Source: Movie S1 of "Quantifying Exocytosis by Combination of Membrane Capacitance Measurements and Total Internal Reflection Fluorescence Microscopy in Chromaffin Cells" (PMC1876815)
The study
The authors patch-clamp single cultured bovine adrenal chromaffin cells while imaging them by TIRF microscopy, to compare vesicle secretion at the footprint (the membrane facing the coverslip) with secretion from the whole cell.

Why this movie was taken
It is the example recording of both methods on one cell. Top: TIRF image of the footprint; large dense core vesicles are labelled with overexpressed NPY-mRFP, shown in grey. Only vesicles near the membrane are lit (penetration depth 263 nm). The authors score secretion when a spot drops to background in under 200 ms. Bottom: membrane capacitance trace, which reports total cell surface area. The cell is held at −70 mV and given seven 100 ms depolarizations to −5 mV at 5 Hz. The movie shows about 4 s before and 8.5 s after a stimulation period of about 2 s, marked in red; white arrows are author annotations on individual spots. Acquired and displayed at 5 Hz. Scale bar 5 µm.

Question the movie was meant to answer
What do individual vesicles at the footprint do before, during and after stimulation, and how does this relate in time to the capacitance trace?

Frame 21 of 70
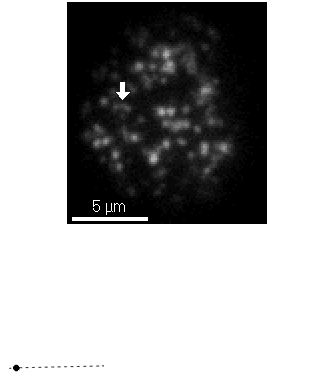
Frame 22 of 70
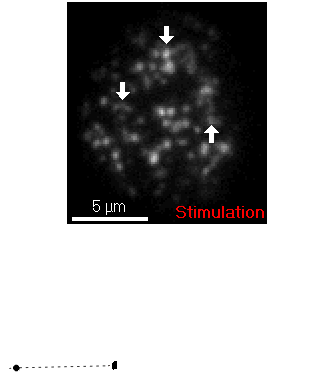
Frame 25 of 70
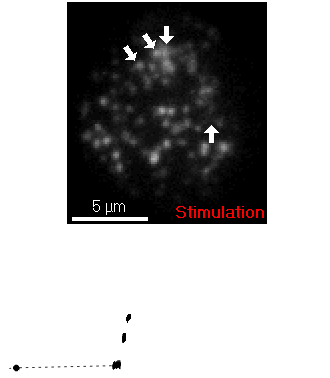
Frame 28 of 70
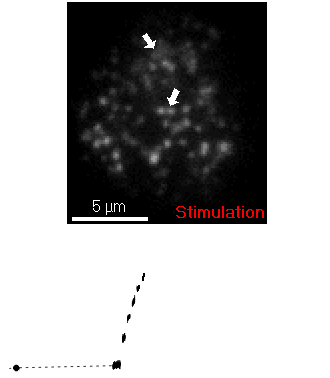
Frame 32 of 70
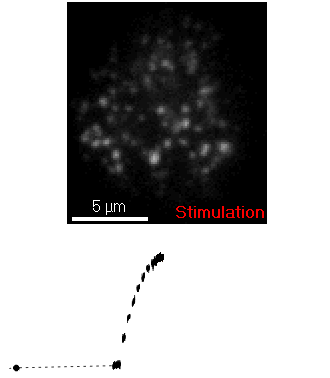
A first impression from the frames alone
Half of the marked releases come from one cluster within about two frames, and their hazes merge. Seen: the brightest upper-cluster vesicle loses its sharp spot by frame 25 and its two marked neighbours by about frame 26. A shared diffuse haze then covers the area, while the equally populated left-edge group keeps its spots. Vesicles within the haze also survive: two or three dim spots in the same cluster remain from frame 28 to the end. Inference: this could be a local calcium-channel hotspot, fusion of one vesicle making the next more likely, or chance in a dense area. The survivors argue against proximity to a hotspot being sufficient.

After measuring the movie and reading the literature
Three neighbouring vesicles empty on successive pulses
In one stimulated adrenal cell, three of the six marked vesicle releases come from one 2-micrometre patch within about 0.4 s and leave a shared glow of released cargo, but six events in one cell cannot show that they helped each other fuse or shared a calcium hotspot.

What decides the cause is missing: repeat trains, other cells, faster frames and a calcium image. There is one cell, one train and six marked events, so cause stays open.

Chromaffin cells release hormone when docked vesicles fuse after calcium entry. The first reader saw half of the marked releases in one patch, with a joint haze, and asked about a calcium hotspot or a chain of fusions.

What is seen: 3 of 6 marked vesicles lie within 1.95 um and lose their spots far beyond normal variation, with drift of at most 0.3 px. Of five visible upper spots three vanish; of five left-edge spots none does, though two dim. The losses spread over frames 24-27. Figure 1B agrees, with arrows I match to these vesicles at about 0.72, 0.93 and 1.14 s. Pulses and frames both run at 5 Hz, so one-frame steps are what pulse-locked release would look like. The order also does not favour a chain: the distant neighbour goes before the adjacent one.

The haze is real. With arrows masked, the vesicle-poor zone nearly doubles, from 15 to 28, at frame 26 and fades over about 3 s, while left and right gaps barely change. Methods describe such clouds of released NPY-mRFP. Spread in the thin cell-glass gap is my inference. Individual clouds cannot be separated, because two of the vesicles share a ring. One spot inside the haze is unchanged and another halves.

Is the grouping beyond chance? By position alone, no: p is 0.13 or more with the six events. Position plus time gives 0.013-0.037 in the tighter windows, but the test was built after seeing the triplet and moves with one-frame choices of event time. Shuffling times among the sites gives 0.10-0.27, and adding an unmarked left loss with measured times gives 0.037-0.13. A patch of raised release probability stays possible at about 30%; the surviving neighbour shows only that membership is not sufficient. Triggering of one vesicle by another has no support beyond the order.

The event list itself is uncertain. Marked left and right events show no clear cloud, and the unmarked left loss takes about four frames; the authors say slow losses are ambiguous. Some spots also vanish after the train, 3 of 31.

Figure 1A-B already shows the six events and times; the grouping is visible there but not discussed. The nearest outside paper opened, PMC3237607, reports fusion-permissive sites in PC12 cells. My conclusion: a real, already depicted event set, most likely ordinary release from a dense patch.

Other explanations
1) Local release-competent patch (calcium channels, SNARE clusters, actin-poor area), about 30%. For: nominal space-time p 0.013-0.037; 3 of 5 upper v 0 of 5 left-edge spots lost; fusion-permissive sites described elsewhere. Against: 3/6 v 0/5 Fisher p=0.18 (5 upper spots by the stricter a check count, similarly weak); 3/6 v 3/44 p=0.018 but the patch was picked after seeing the events. Neighbour (85,64) survives: membership is not sufficient, which does not exclude a patch. Untested: calcium entry.

2) One fusion promotes the next, about 5%. For: order U1, U3, U2 in roughly 1-frame steps. Against: pulse and frame periods are both 0.2 s, so pulse locking mimics a chain; the second loss, U3, is the farther one from U1 (about 1.95 um), not the adjacent U2 (about 0.65 um); time shuffle p 0.10-0.27. Untested: faster imaging.

3) Compound fusion, below 3%: spots are resolved and lost in different frames.

4) Retreat or focus change rather than fusion, about 5% for U1-U3. Against: cloud, no drift, stable left-edge spot 62->64. Open for L, R and unmarked (68,135), which show no cloud; the paper says slow loss with mRFP is ambiguous.

5) Annotation or display artefact, below 3%: haze persists with arrow pixels masked.

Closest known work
PMC1876815 (source, opened): same cell; events marked, timed, clouds described; no clustering analysis.
Nearest outside paper, PMC3237607 (opened at passages): PC12 cells, TIRF; states that there are specific sites where fusion is permitted and large areas where it is not, credits Robinson and colleagues for seeing this first in neuroendocrine cells, and finds most events in actin-poor areas. Same: spatially restricted release. Differs: many events, actin label, no sub-second neighbour timing in the passages read.
PMC9409273 (opened at passages): chromaffin cells; nicotinic receptor patches lie closer to exocytotic sites than randomised positions. Differs: no live event timing.
PMC6190647 (opened at passages): bovine chromaffin cells; secretory events accumulate in regions of cortical expansion and retraction over tens of seconds.
PMC5451232 (opened at passages): INS1 beta cells; granule-localised calcium influx, partially synchronised exocytosis.
PMC11795275 (opened at passages): sequential and compound fusion in beta cells; a different phenomenon.
Left as new: only an untested suggestion that separate neighbours empty on successive pulses, from 3 events.

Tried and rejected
Drift or focus: at most 0.3 px. Haze as arrow overlay: rejected, arrows masked. One-instant release: rejected. Separate cloud for each vesicle: not resolvable. Cluster tests rerun with eight statistics, two sets of event times and the unmarked loss: draw p from 0.013 to 0.27 apart from one empty window (1.0); every informative time shuffle is 0.097 or higher. Automatic detector: flags 2 of 6 marked events, so not used as an event list. My earlier wording that the unmarked loss was abrupt was wrong: it takes about four frames. Three searches for a direct sub-second neighbour test in chromaffin cells found none; the index is partial and one search returned only unrelated epidemiology.

